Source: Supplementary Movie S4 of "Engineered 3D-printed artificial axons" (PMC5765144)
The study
The authors 3D-print arrays of thin, soft polymer fibers that stand in for nerve axons, coat them with ligands, seed them with rat oligodendrocyte precursor cells (the lineage that makes myelin in the central nervous system), and study how the cells respond to fiber stiffness, diameter and coating.

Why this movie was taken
It is a live-imaging test of the platform, one of two movies filmed under the same stated conditions. Cells are on pHEMA hydrogel fibers (the stiffer ink, about 333 kPa, 10 µm fiber diameter, poly-D-lysine coating) at day 3 in culture. Green is fluorescence of MBP-GFP (MBP is myelin basic protein, a myelin marker), expressed from a virus construct. Red is the phase contrast channel in pseudo-color, used to show the fibers; other objects with phase contrast can also appear red. Single panel, 40x, 37 °C, 5% CO2, one frame every 3 min for about 3 h. No clock or scale bar is visible in the frames checked.

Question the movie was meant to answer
What do MBP-GFP-expressing cells and their processes do on and between the fibers over a few hours?

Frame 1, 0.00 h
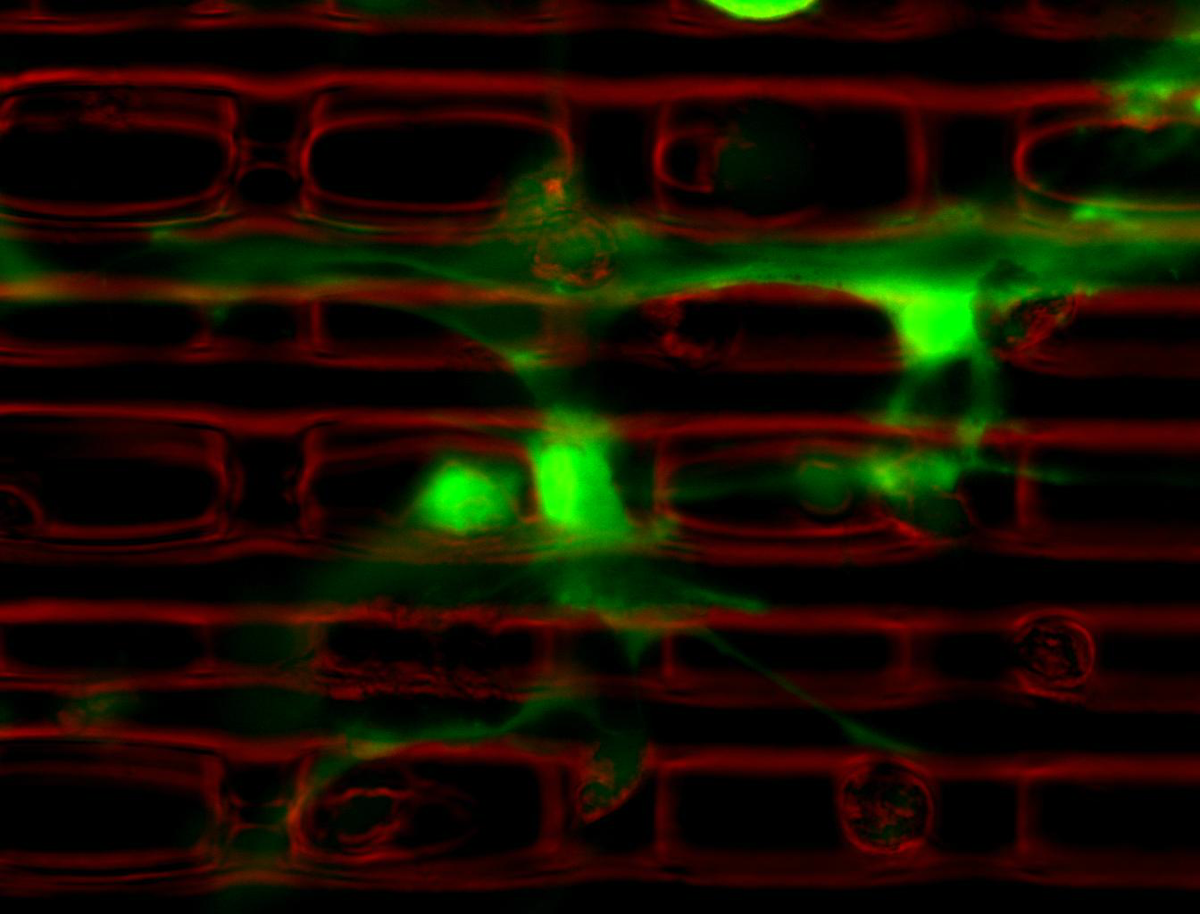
Oligodendrocytes myelinate by extending many processes, testing candidate axons, and spreading membrane along and around those they keep. Their precursors can do much of this on inert fibers, so geometry, stiffness and adhesion can be studied without neuronal signals. Here the axon substitutes are stiff pHEMA fibers, still far softer than glass or plastic, and poly-D-lysine gives the cells a charged surface to adhere to. MBP-GFP marks the cells expressing the viral construct. Because expression is virus-driven, brightness alone does not prove maturation or compact myelin.

At day 3 the labelled cells are already attached and spread. Bright, thick cell bodies sit against the fibers, while dimmer, thinner membrane reaches away from them. One cell body is continuous with a long band of membrane running along the fiber direction, and it also sends short branches across to the next fiber. A neighbouring cell extends a broad, thin sheet and a fine process that spans a gap toward another fiber. The rounded, granular bodies with little GFP are probably unlabelled or dying cells.

This single plane cannot show whether any membrane encircles a fiber. The coming hours will test whether these contacts are stable, or whether processes extend, retract and switch fibers.

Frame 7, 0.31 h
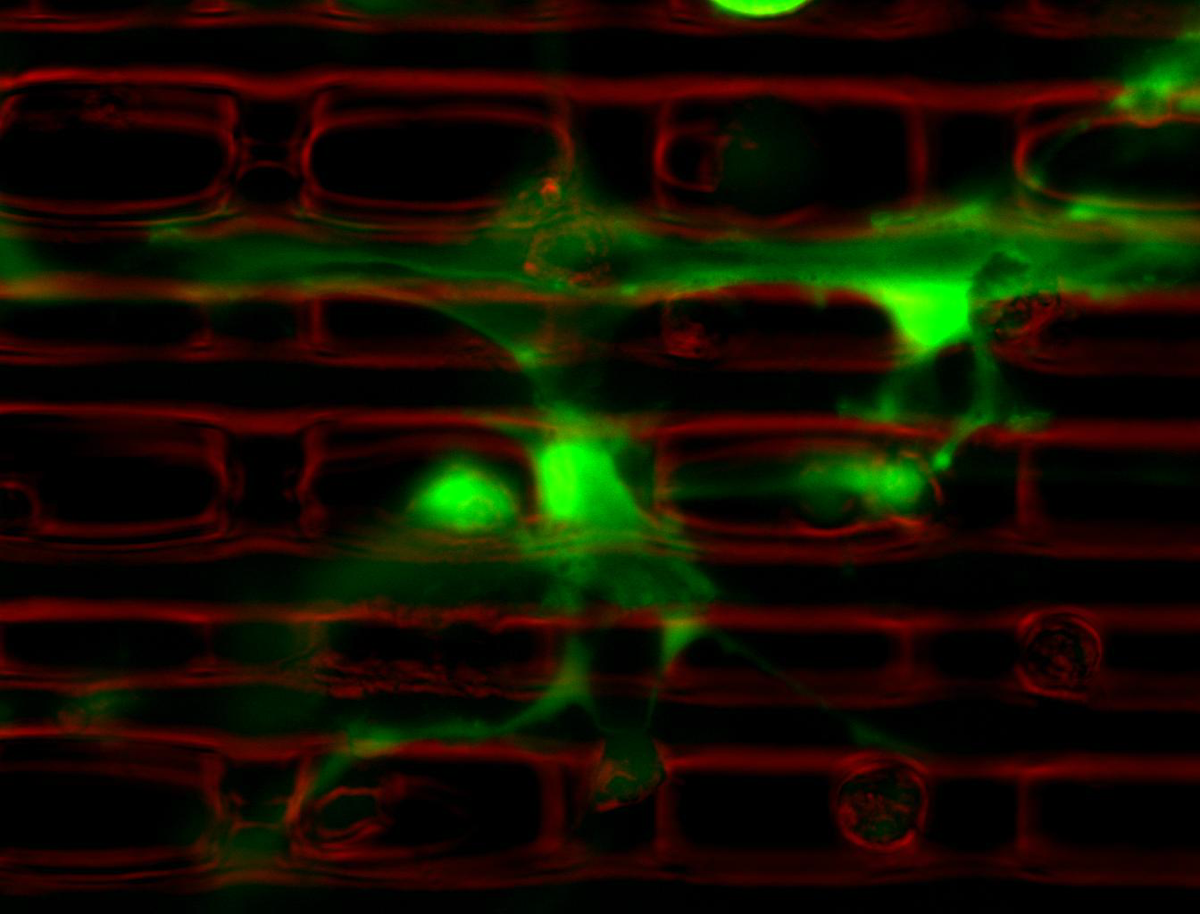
The two labelled cells are remodelling their fine processes within minutes, while their main attachments hold. The long band along the fiber barely changes. Below it, the same cell's short branches spread small feet along the next fiber. One branch thins and ends in a bright bulb as the small labelled body it touched rounds up and partly pulls away. That body also loses its faint side process early on, so this looks like contact being released, though a strand outside the focal plane could remain.

The central cell's sheet withdraws its pointed edge along the fiber, while a short spike at its margin shifts and lengthens into a strand reaching a granular body near the next fiber. Another branch beside it becomes more distinct, and the older fine bridge dims but persists. Probably actin-driven protrusion and local contraction are redistributing membrane between sheet and processes. This supports ongoing exploration of contacts, but does not show wrapping.

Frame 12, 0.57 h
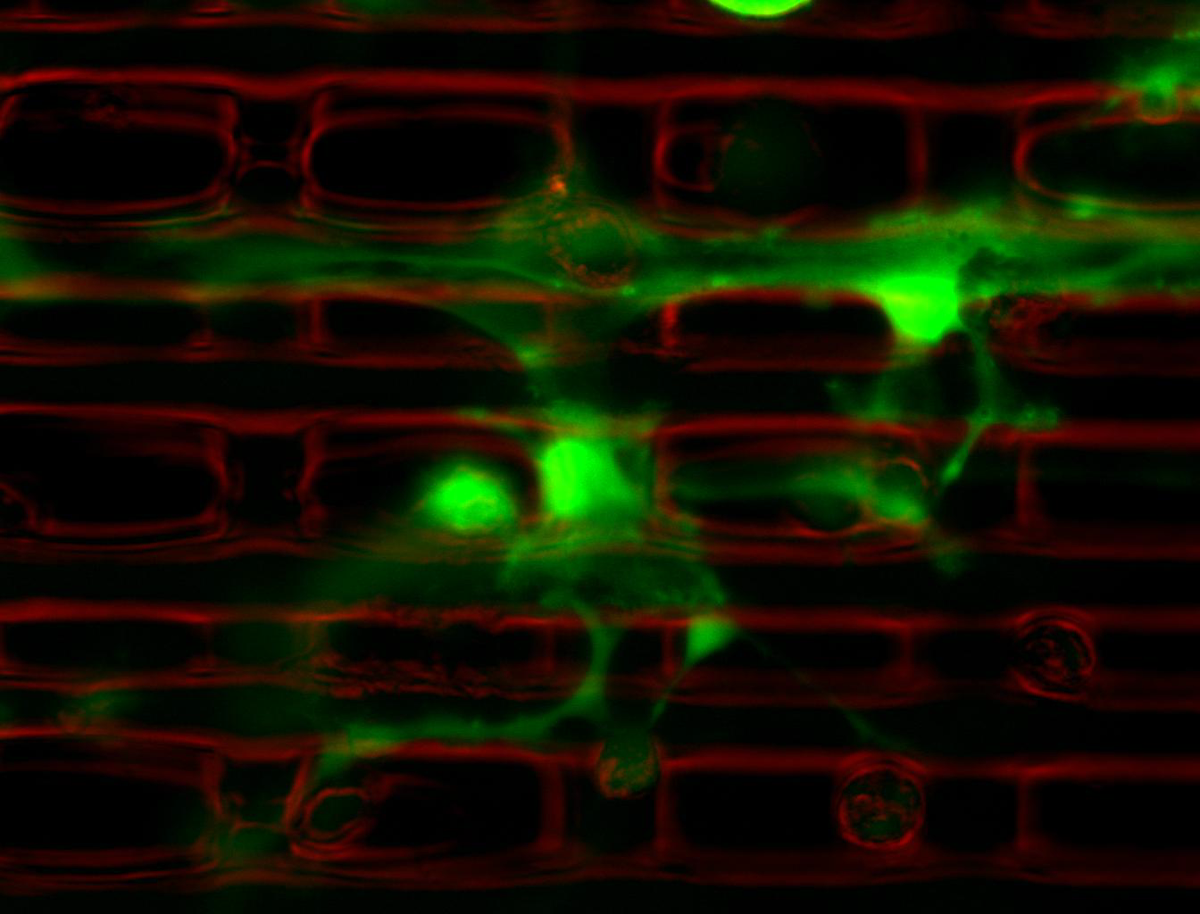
The cells keep their main attachments while their finer membrane is steadily re-sorted, and the small labelled body turns out to be active. Its bright mass shifts away from the upper cell's branch and spreads lower against the fiber edge, then a faint extension appears over the fiber beyond. So its rounding was temporary: it is probably alive and re-spreading. The branch stays extended, its bulb now tapered, and a fine thread still runs from its tip to the small body. The contact has therefore been drawn out into a tether rather than fully released. The same cell's feet creep a little further along the neighbouring fiber.

Below the central cell, the triangular node at the sheet's edge slides along its fiber by about half a fiber width and thickens, carrying the attached strand with it, and the adjacent branch sharpens into a stout fork. The thin bridge dims further, so membrane may be concentrating in supported processes, although focus could also dim it. Unlabelled granular bodies also move, including one along the long band, which itself stays in place. None of this demonstrates wrapping.

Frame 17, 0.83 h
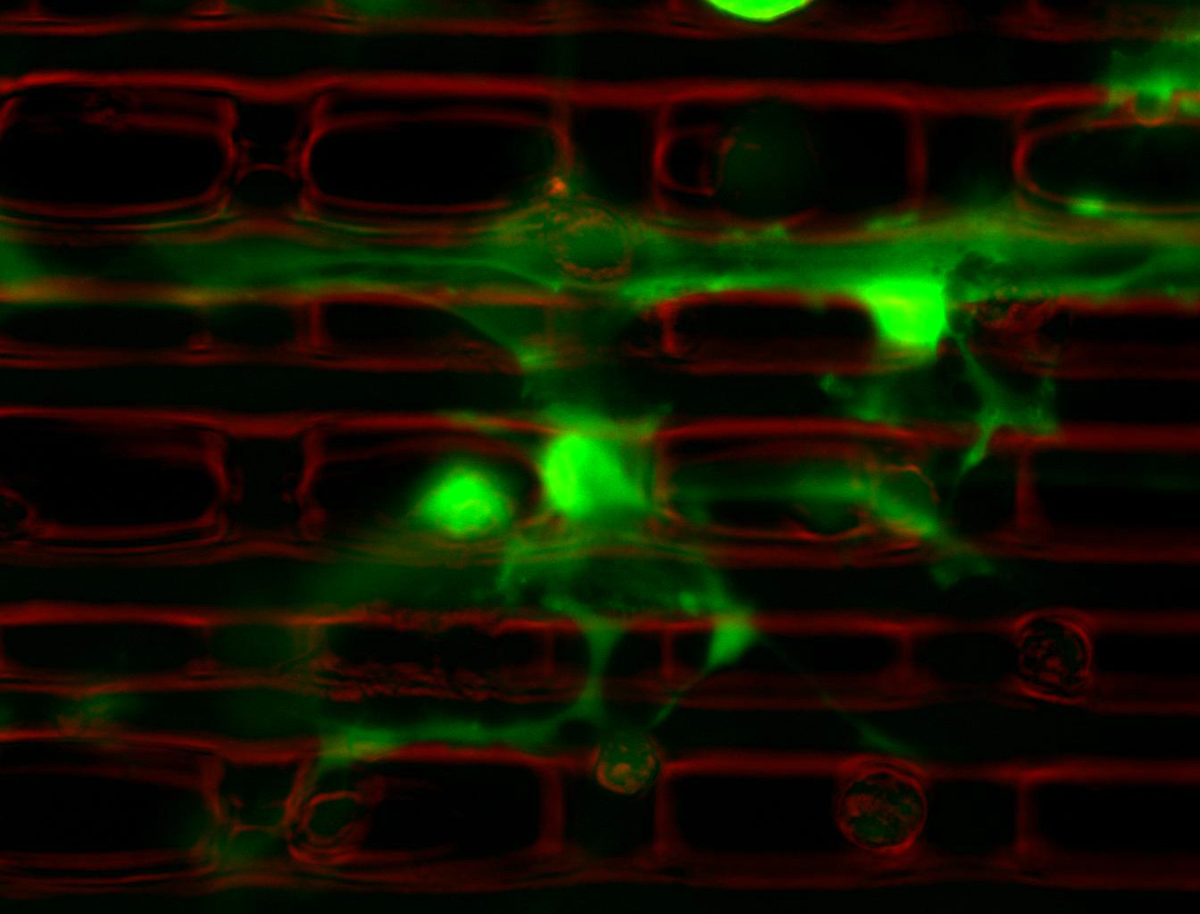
The small labelled cell is now clearly spreading, which strengthens the case that it is alive. Its compact bright mass thins along its fiber while the faint extension over the neighbouring fiber lengthens and splays at its end. Membrane and cytoplasm are probably flowing from the rounded mass into this protrusion, although some dimming could be a focus change.

The upper cell draws its branch back from the small cell: the tip shortens and tapers, leaving a longer, thinner thread that still joins the two. Meanwhile its feet broaden, with one sending a fine strand back up toward the debris beside the soma, and the cell body creeps about 2 µm along the fiber. The cell may be taking up membrane from the shortened branch, but the frames cannot trace that flow.

The central cell's node keeps sliding in the same direction, now stretched into the sheet margin, which suggests sustained traction. The stout fork beside it narrows a little, but its stem and lower arms remain continuous. The long fiber-aligned band persists, so the cross-fiber contacts remain the more changeable ones.

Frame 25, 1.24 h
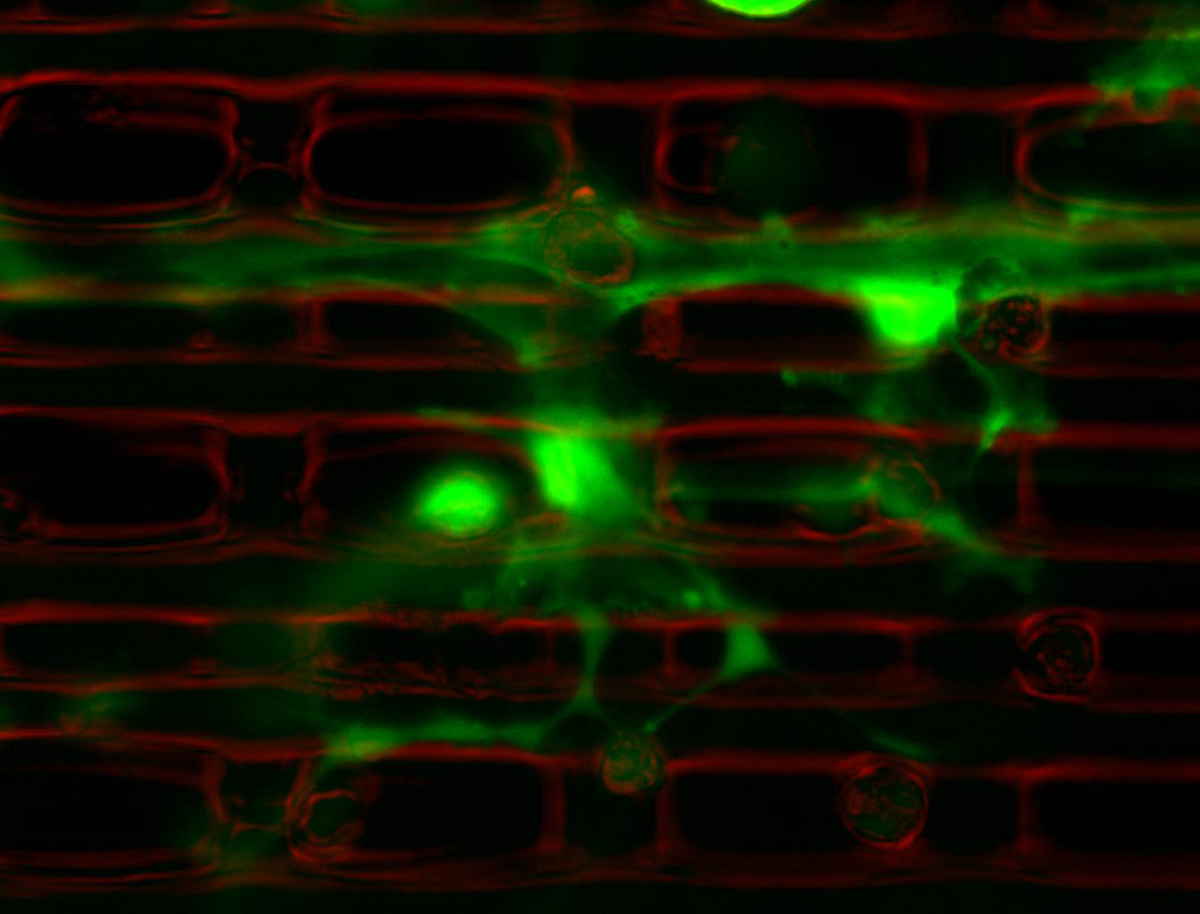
The small labelled cell keeps advancing: its leading extension lengthens and splays over the neighbouring fiber, while the faint band trailing toward the central cell narrows into a taut-looking thread. Probably protrusion at the front is paired with tension behind, although a focus shift could also sharpen the thread.

The upper cell is shifting its effort from one contact site to another. Its branch shortens toward the neighbouring fiber and its tip is drawn in, but a fine curved thread still links it to the small cell. At the same time a fine process from its foot gradually reaches further in the opposite direction. The cell body stays anchored to the long band.

The central cell's node has moved a little further and become triangular, with straighter strands at its corners, as expected of a junction held under tension. The fork beside it keeps its stem and thin lower arms. Strands can thin without letting go, but wrapping remains unresolved.

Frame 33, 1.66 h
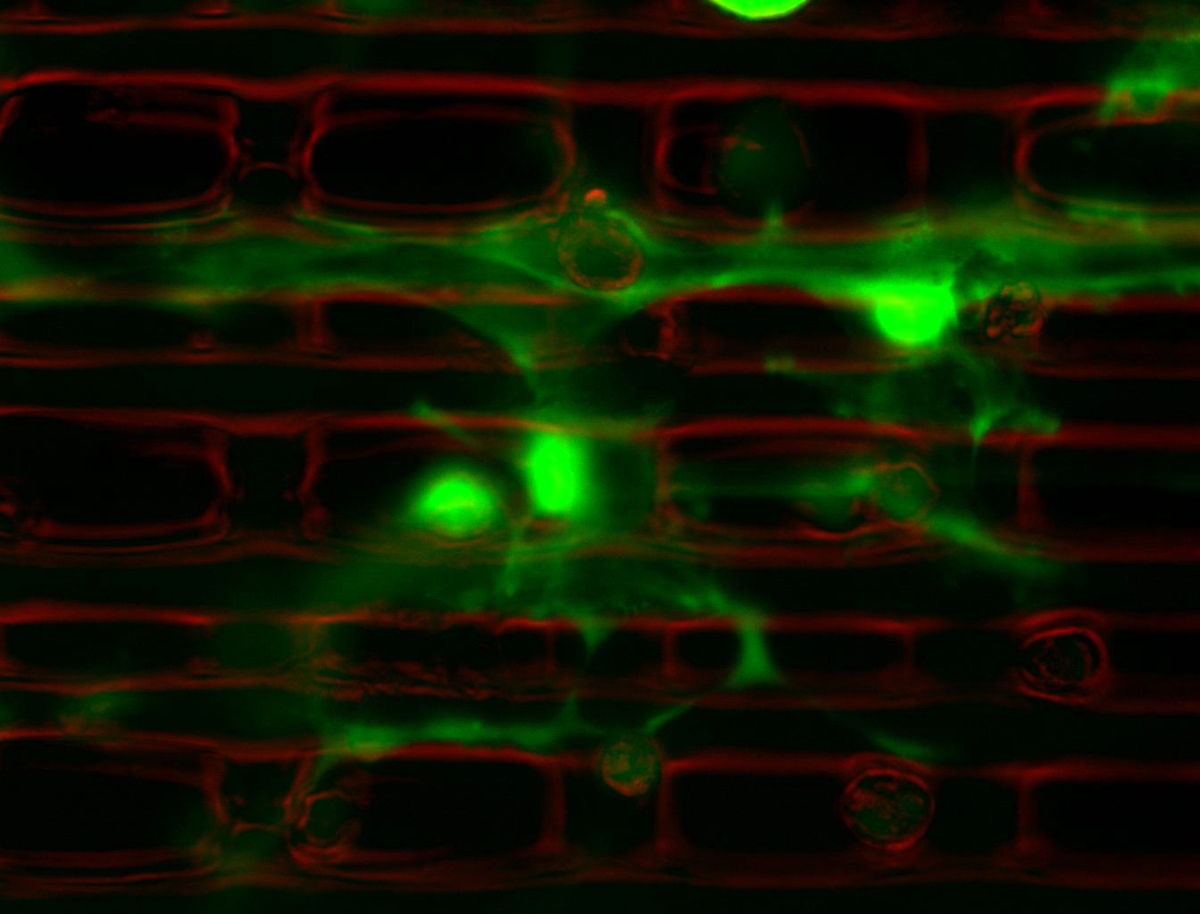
The central cell is now pulling in and thinning some of its outlying membrane. Its bright body loses the flare on one flank and becomes a compact, upright mass about a fifth narrower, probably as cytoplasm is drawn inward, though some of the flare may have left the focal plane. The forked strand below it thins strongly through the middle, so its two tapered ends are joined only by a fine, continuous thread. This looks like membrane being drawn toward both anchors while a thin core holds the connection. The neighbouring node stays anchored but narrows into a taller wedge, and its strands to the granular body and across the gap remain visible.

The upper cell's link to its foot also dims, while the foot keeps its long arm along the fiber. The small cell's extension loses its splayed tip and straightens into a narrower process, perhaps moving from exploration to tension. The fiber-aligned band persists, and wrapping is still not shown.

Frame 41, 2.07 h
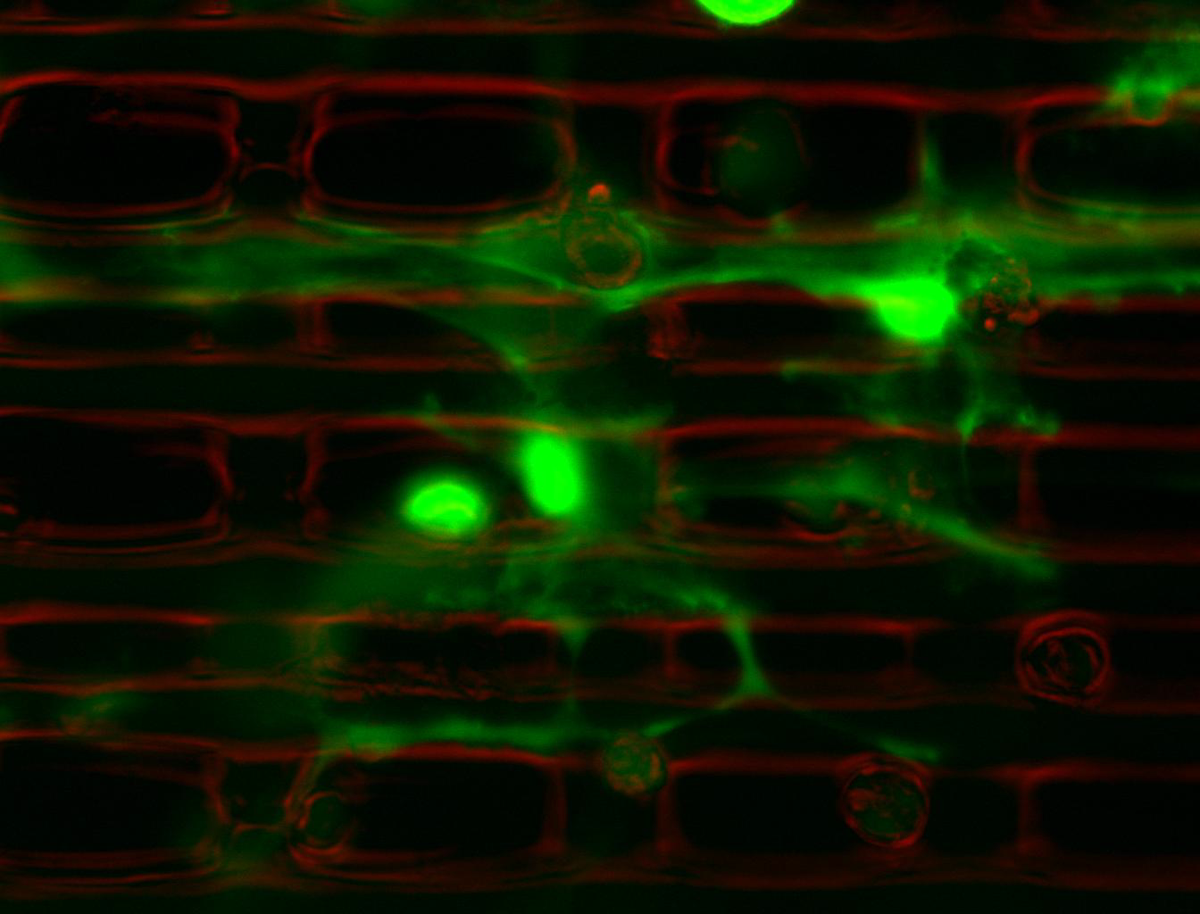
The upper cell is opening a new search while older membrane contacts are stretched thinner. A pointed process rises from its fiber-aligned band midway through the interval and lengthens within minutes toward the next fiber. It follows a cross-strut of the scaffold, which probably supports an actin-driven protrusion; a short spur elsewhere on the same band flattens. So the band is a stable base from which the cell keeps probing, rather than an inactive contact.

The central cell's node draws out into a slender Y, with its corner strands still attached, which fits continued tension. The neighbouring fork thins to a barely visible thread through its middle, while its upper end stays thick and its lower end fades. The two ends remain joined.

Beside the small labelled cell, a round body loses its outline and leaves granules, while the cell's straight process persists. Another granular body, next to the upper cell's soma, also breaks up. Both look like dying cells or debris, although detachment or focus could contribute. Wrapping remains unresolved.

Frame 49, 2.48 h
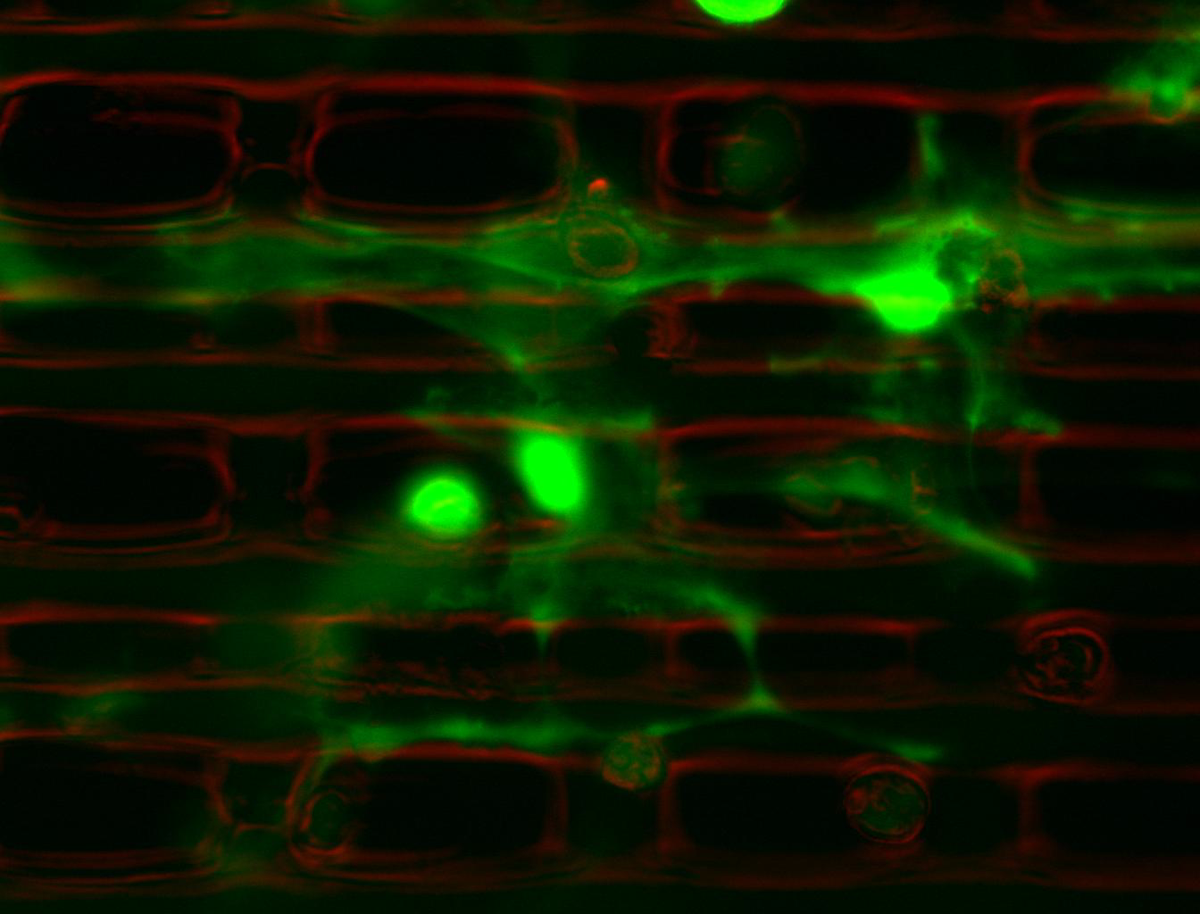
The upper cell extends its new search to its full reach while its soma is pulled closer to the band. The cross-strut process nearly reaches the next fiber by about 2.3 h, then holds its length and gains a blunter tip, while the soma flattens from a drop into a wedge against its own fiber. GFP membrane also brightens around the dark granular body beside it as the debris compacts. This could be engulfment, but membrane simply draping over the body, or a focus shift, would look the same.

The small labelled cell's straight process has stopped advancing: its tip slowly draws back and blunts, favouring tension over protrusion.

The central cell's Y-shaped node thins along its stem but stays anchored. The upper end of the fork slides steadily back beneath the soma by about half a fiber width, and the fine thread below it still joins the band on the fiber beyond. Traction therefore continues through thin strands without severing them. Wrapping remains unresolved.

